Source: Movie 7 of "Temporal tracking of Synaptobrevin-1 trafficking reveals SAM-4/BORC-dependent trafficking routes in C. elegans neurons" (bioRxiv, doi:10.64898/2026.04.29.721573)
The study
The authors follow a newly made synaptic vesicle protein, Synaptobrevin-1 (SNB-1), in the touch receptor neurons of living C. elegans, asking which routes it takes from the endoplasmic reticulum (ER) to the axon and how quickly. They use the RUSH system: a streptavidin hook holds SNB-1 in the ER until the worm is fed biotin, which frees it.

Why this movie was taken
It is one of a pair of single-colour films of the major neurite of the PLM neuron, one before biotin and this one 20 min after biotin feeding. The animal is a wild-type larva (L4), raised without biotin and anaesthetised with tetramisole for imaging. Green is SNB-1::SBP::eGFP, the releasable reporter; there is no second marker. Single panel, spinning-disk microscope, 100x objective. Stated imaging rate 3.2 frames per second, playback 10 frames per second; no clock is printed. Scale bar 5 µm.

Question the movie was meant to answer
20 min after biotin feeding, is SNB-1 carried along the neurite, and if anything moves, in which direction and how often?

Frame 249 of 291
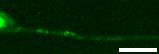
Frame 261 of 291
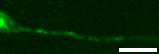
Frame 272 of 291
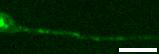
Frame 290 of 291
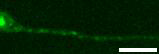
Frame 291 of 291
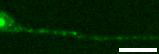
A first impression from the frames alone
A possible birth of a carrier: a spot swells out of the bright somatic core, separates and edges toward the neck. The frames show the core growing a neckward lobe (249-261), a distinct bead still touching the core (266-274), then a small spot separated from it and nearer the neck (282-291). Spots also sit close to this edge at frames 25, 34, 199 and 224, so it may be a recurrent exit place. If the core is Golgi (inference; there is no marker), this could be a post-Golgi SNB-1 carrier forming and leaving, the step between ER release and axonal entry that the study asks about. Its drift, near 0.1 µm/s, is far slower than the axonal runs, so it may not yet be on a long track. The notes mention the moving spot but not its earlier attachment or the repeated use of the site. A Golgi or ER element shifting through focus would look similar.

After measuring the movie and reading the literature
A bead leaves the bright cell-body core, then stalls
Once in this film, the bright store of newly released synaptic vesicle protein in the cell body puts out a lobe, part of which shifts about a third of a micrometre toward the nerve process as a barely separate bead, then stops and fades without being seen to enter it.

After biotin, Synaptobrevin-1 (SNB-1) leaves the ER, gathers at bright bodies beside the nucleus and then appears in carriers. The first reader proposed that Movie 7 catches a carrier being born there, perhaps repeatedly. That claim needs a Golgi marker, z-stacks, proof of fission and a fate in the neurite. None is available in this one-colour, one-plane film, and the visible fate is negative.

What is seen is one event in one cell. Core reach toward the neck, median 4.3-4.7 px, rises to 8.2-8.3 px at frames 265-276 and never passes about 6.2 px at those angles outside frames 250-285. It survives removal of general core brightening: the residual peaks at 56, against an outside maximum of 25. The excess then shifts from x=6 to x=9 by frame 283 while the core side clears, about 0.3 µm in 2.5 s. Three of four baselines agree; the fourth loses the bead at 282-283. Drift is negligible.

Two parts of the claim fail. The bead stalls near x=8-9 and fades. The site is not shown to be reused: none of the four other frames named has a comparable excursion, and the clearest earlier spot drifts coreward. Separation is also marginal: a valley of about 10 grey levels against noise of about 5, and a spot fit fails at 281-283. A displacement scan found this event, but its time-reversed control was nearly as active at the middle threshold.

Movie 5, at the same time after biotin, supports the reading. There a lobe elongates, detaches and crosses the soma with SNG-1, its peak moving from x=3 to 16. It is the only clear repeat in five movies opened, and it goes to the opposite body, so leaving the core need not mean going to the axon. S2B and Movie 1 place such bodies beside or overlapping MAN-II. A detaching or still tethered Golgi-linked element is my reading, about 55%; a Golgi arm shifting into focus, about 28%, remains open because the wider core swells near frame 263 and traffic crosses planes.

The preprint shows somatic SNB-1 compartments moving away from bright bodies (Figs 1D, 4A) but scores only co-migration and does not describe this event. Golgi exit of these proteins is known from rodent RUSH work (PMC9894587), and a trans-Golgi origin from flies (PMC8025234). What remains new is one weak example of a known step.

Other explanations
1. Core turning, deforming or moving through focus so that a permanent Golgi arm swings into view: about 28%.
For: core brightness and area rise from about frame 190; the upper border also swells at frame 263 (6.4 px, median 4.2); lobe correlates with core (0.61) and upper border (0.66). Authors note somatic traffic in several planes.
Against: a large residual remains after regressing both out; signal moves outward while the core side empties. Not excluded without z-stacks.

2. An existing carrier or endosome that lay against the core and then moved away: about 14%.
For: a saturated core would hide it; an earlier spot moves coreward.
Against: gradual growth of the lobe over frames 256-265.

3. Noise or compression: about 3%.
Against: the lobe exceeds its own history by more than 3 SD for over 10 frames. The later bead alone is less secure.

4. Display scaling or bleaching: does not explain a local lobe (inference).

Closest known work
Nearest: the source preprint, Fig 1D and Movie 5 (opened), also Fig 4A. Same neuron, reporter and time; a compartment leaves a bright somatic body, more clearly and with SNG-1. Left as new here: only one more, weaker example, neckward and then stalling.
Nearest published paper opened: PMC9894587 (passages). RUSH of synaptotagmin 1 and synaptobrevin 2 in cultured rodent neurons; cargo leaves the Golgi 20-30 min after biotin and enters axons. Differs: axonal entry measured; no single birth event in the passages read.
PMC8025234 (passages opened): fly precursors originate at the trans-Golgi, with short tubules in rab2 mutants. Differs: genetics and fixed-tissue microscopy in the soma.
PMC11081264 (passages opened): same neuron; states that carriers leaving the cell body are tubular. Differs: no birth event in the passages read.
PMC5716593 (abstract only): Golgi regulators of carrier size and content.

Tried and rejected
- Gaussian spot fits on the sloping core edge were unstable and gave no spot at 281-283.
- A bead-plus-valley detector fired in most frames (220 counted at dip 3) from static texture; it cannot count recurrence and shows that a shallow valley alone is not special.
- The automatic tracker found Movie 5's event but also many stationary or drifting tracks in Movies 2, 3 and 6, including before biotin, so its counts are not used.
- Front position at threshold 110 reached 11.2 px at frame 100 from a passing spot and is not specific.
- The whole-film median baseline loses the bead at 282-283.
- Time-reversed scan gave 9 hits against 10 forward at threshold 120, mostly near frames 201-204, so that statistic is specific only at the highest threshold, where it also keeps a one-point swelling at 261.
- A streak in the neck near frames 262-268 precedes the bead's separation, so it is not the bead entering the axon.

